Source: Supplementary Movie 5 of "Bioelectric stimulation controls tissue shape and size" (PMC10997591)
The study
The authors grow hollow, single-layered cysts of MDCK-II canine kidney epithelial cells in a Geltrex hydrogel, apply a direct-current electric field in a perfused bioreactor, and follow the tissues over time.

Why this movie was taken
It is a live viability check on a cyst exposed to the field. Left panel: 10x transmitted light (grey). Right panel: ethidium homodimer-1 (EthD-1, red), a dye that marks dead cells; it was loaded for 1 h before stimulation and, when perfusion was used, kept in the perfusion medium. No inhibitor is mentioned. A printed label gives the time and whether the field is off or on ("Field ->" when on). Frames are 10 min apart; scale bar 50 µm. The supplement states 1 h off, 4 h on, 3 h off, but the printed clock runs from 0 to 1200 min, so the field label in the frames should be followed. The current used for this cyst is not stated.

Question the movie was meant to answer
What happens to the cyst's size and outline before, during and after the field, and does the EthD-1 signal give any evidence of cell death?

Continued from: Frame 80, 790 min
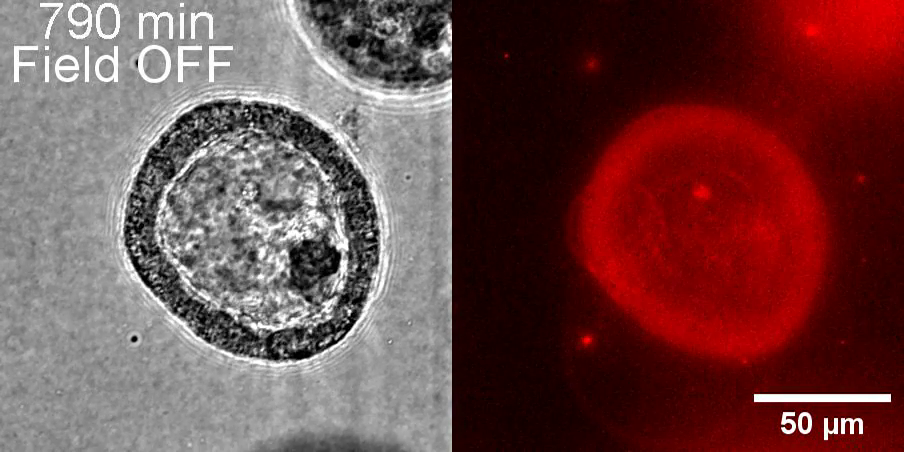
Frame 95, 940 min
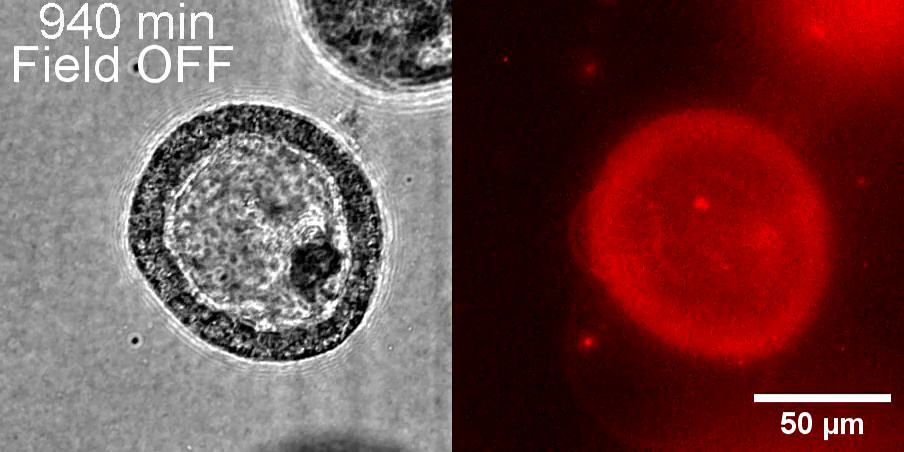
The cyst comes close to a post-field steady state, with at most a slight loss of lumen fluid. It measures about 93 µm along the former field axis and 94-95 µm across it, 1-2 µm less than at 790 min and close to the measurement limit, and it loses volume only about half as fast as before. Secretion is probably nearly balanced by leakage and absorption across a sealed layer. Ten hours or so after the field ended, the cyst has neither refilled nor returned to about 87 µm, so some of the enlargement is long-lasting. Gel yielding, wall remodelling and cell growth remain possible causes.

The wall stays an even 13-14 µm thick. The dark cell clump becomes slightly rounder against the downstream wall, as cohesive or contracting cells might, and moves less than 1 µm relative to the gel. The granular body and its EthD-1 point move about 4 µm over the same time, so they probably lie free in the lumen or hang from something other than the clump. The diffuse EthD-1 patch over the clump's inner end brightens further, to more than most of the wall, which leaves open mild membrane damage there. No wall nuclei brighten.

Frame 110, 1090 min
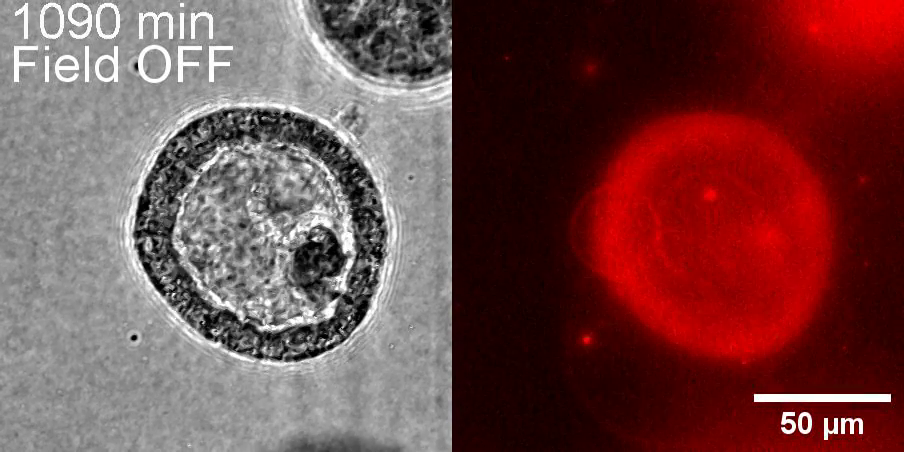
The cyst remains close to its post-field balance, with secretion nearly matching leakage and absorption. It is about 91-92 µm along the former field axis and 93-94 µm across it. That 1 µm loss is barely measurable, but the upstream wall retracts about 2 µm while a nearby gel speck barely moves, so very slow settling probably continues. The wall remains about 14 µm thick, and the seal is probably intact.

Inside, the dark cell clump rounds up further, and a pale gap opens between its lower side and the downstream wall. Its cells may be pulling together and loosening from the layer, though a remaining dark bridge suggests that they are not free. The clump as a whole moves only 1-2 µm, while the granular body with its EthD-1 point ends 4-5 µm away after wandering back and forth, as loose material in the lumen would.

The diffuse EthD-1 patch over the clump's inner end stays brighter than most of the wall, so damaged or dying cells in the clump are possible, but neither clump nor wall shows a distinct bright nucleus. The signal over the whole wall also creeps up by several percent. The arcs near the upstream edge look like out-of-focus light.

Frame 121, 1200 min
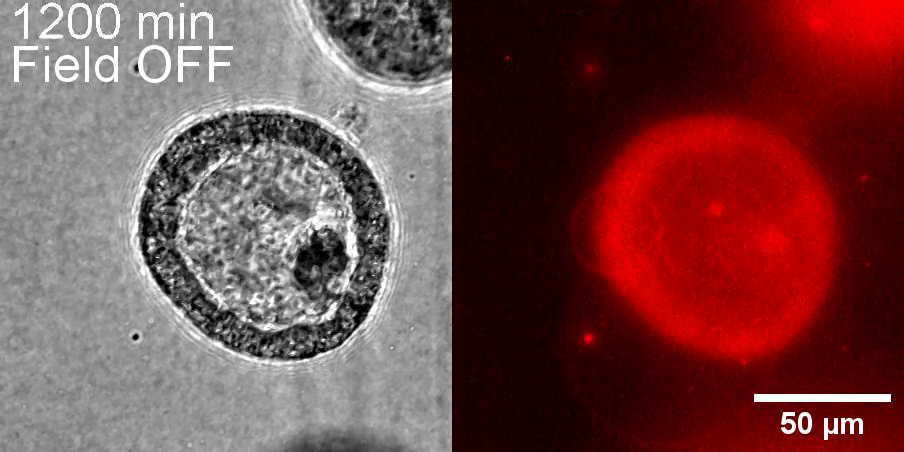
The cyst ends the movie near its post-field balance, with secretion probably almost matching leakage and absorption across a sealed layer. It is about 91 µm along the former field axis and 92-93 µm across it, a further loss of 2-3% in volume that is close to the measurement limit. Its wall remains an even 13-14 µm thick. Fifteen hours after the field ended, its cross-section is still about a quarter larger than before stimulation, or roughly 40% more volume if the unseen axis followed.

The dark clump becomes more oval, and at the last time point the bridge joining it to the downstream wall is no longer clear. Its cells may be detaching, although focus also shifts and they could stay attached above or below. The granular body and its EthD-1 point move about 5 µm inward while the clump hardly moves, which again fits loose material in the lumen.

EthD-1 marks this weakening point, a diffuse patch over the clump that is brighter than most of the wall, and a general haze that has grown almost threefold since the start. No wall nucleus stands out, so inflation, partial collapse and recovery occurred without detectable widespread death, though a few damaged cells in the clump cannot be excluded.

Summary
This MDCK-II cyst behaves like a sealed, pumping shell: ion transport draws water into the lumen, while wall tension, leakage and the gel oppose filling. It stayed near 87 µm across during the first field-off hour. After the 1 V/cm field came on, it was already larger within 10-20 min and reached about 117 by 124 µm at 190 min, roughly three times its starting volume if the unseen axis followed. It then lost about a third of that volume within 10 min, probably through a failed seal, and deflated to about 91 µm by 220 min. Granular material appeared outside the thin rim facing the neighbouring cyst at the collapse, a possible breach site. Still under the field, the cyst refilled to about 100 µm by 290 min, which suggests the leak had closed.

Upstream cells stayed tall while other parts of the wall thinned. With the field off from 300 min, filling stopped. Over the next hours the wall evened to 13-14 µm and the cyst settled slowly to 91-93 µm by 1200 min, still roughly 40% above its starting volume. The field-driven ion entry and junctional leak are inferred, not seen.

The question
The size and outline part is answered clearly for this one cyst. It was stable and slightly angular before the field (0 min), and larger and rounder during it (90-190 min). It partly collapsed at 200-220 min and refilled by 290 min. Afterwards it shrank slowly but stayed above its starting size (310-1200 min). A second cyst in the study, filmed in the same way, also grew while the field was on and shrank slowly afterwards.

Cell death is answered partly. No wall nucleus brightened, even around the collapse. One interior EthD-1 point fits a dead shed cell or fragment; a faint point was there before the field, and it probably only came into focus at 310 min. A diffuse patch over the dark cell clump became brighter than most of the wall from about 790 min, so a few damaged cells there are possible. Widespread death is unlikely, but diffuse wall signal rose almost threefold over the movie, and there is no positive dye control. Without an unstimulated cyst, the movie cannot prove that the field caused the changes.

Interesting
1. Upstream cells stayed 13-18 µm tall as the cyst inflated, and shortened slowly after the field. I am fairly sure of the asymmetry, less of its cause. In the study's confocal movies it is the downstream side, by the printed arrow, that thickens; nuclei move toward it, and the thick side switches when the field is reversed. The opposite side is thick here, perhaps because of local gel and neighbour resistance, or because the arrow or image orientation differs between the recordings. Reversing the field on this setup, with labelled nuclei and a checked electrode polarity, would settle it.

2. The cyst collapsed and refilled under a constant field, suggesting a pressure-released, resealable leak. The volume loss is clear; the route is a guess, with the rim facing the neighbour the best candidate. A fluorescent dextran and tagged ZO-1, imaged every few seconds, could show where and how long the seal opens.

3. Diffuse EthD-1 signal rose across the wall, and also in the neighbour, without distinct bright nuclei. The second cyst shows a similar, almost threefold rise, so the collapse is not needed for it. It could mean slow dye uptake, mild membrane permeability or autofluorescence; focus also contributes. I am confident of the rise, not its meaning. Dye-free and unstimulated cysts, plus permeabilised controls and confocal imaging, would separate these.

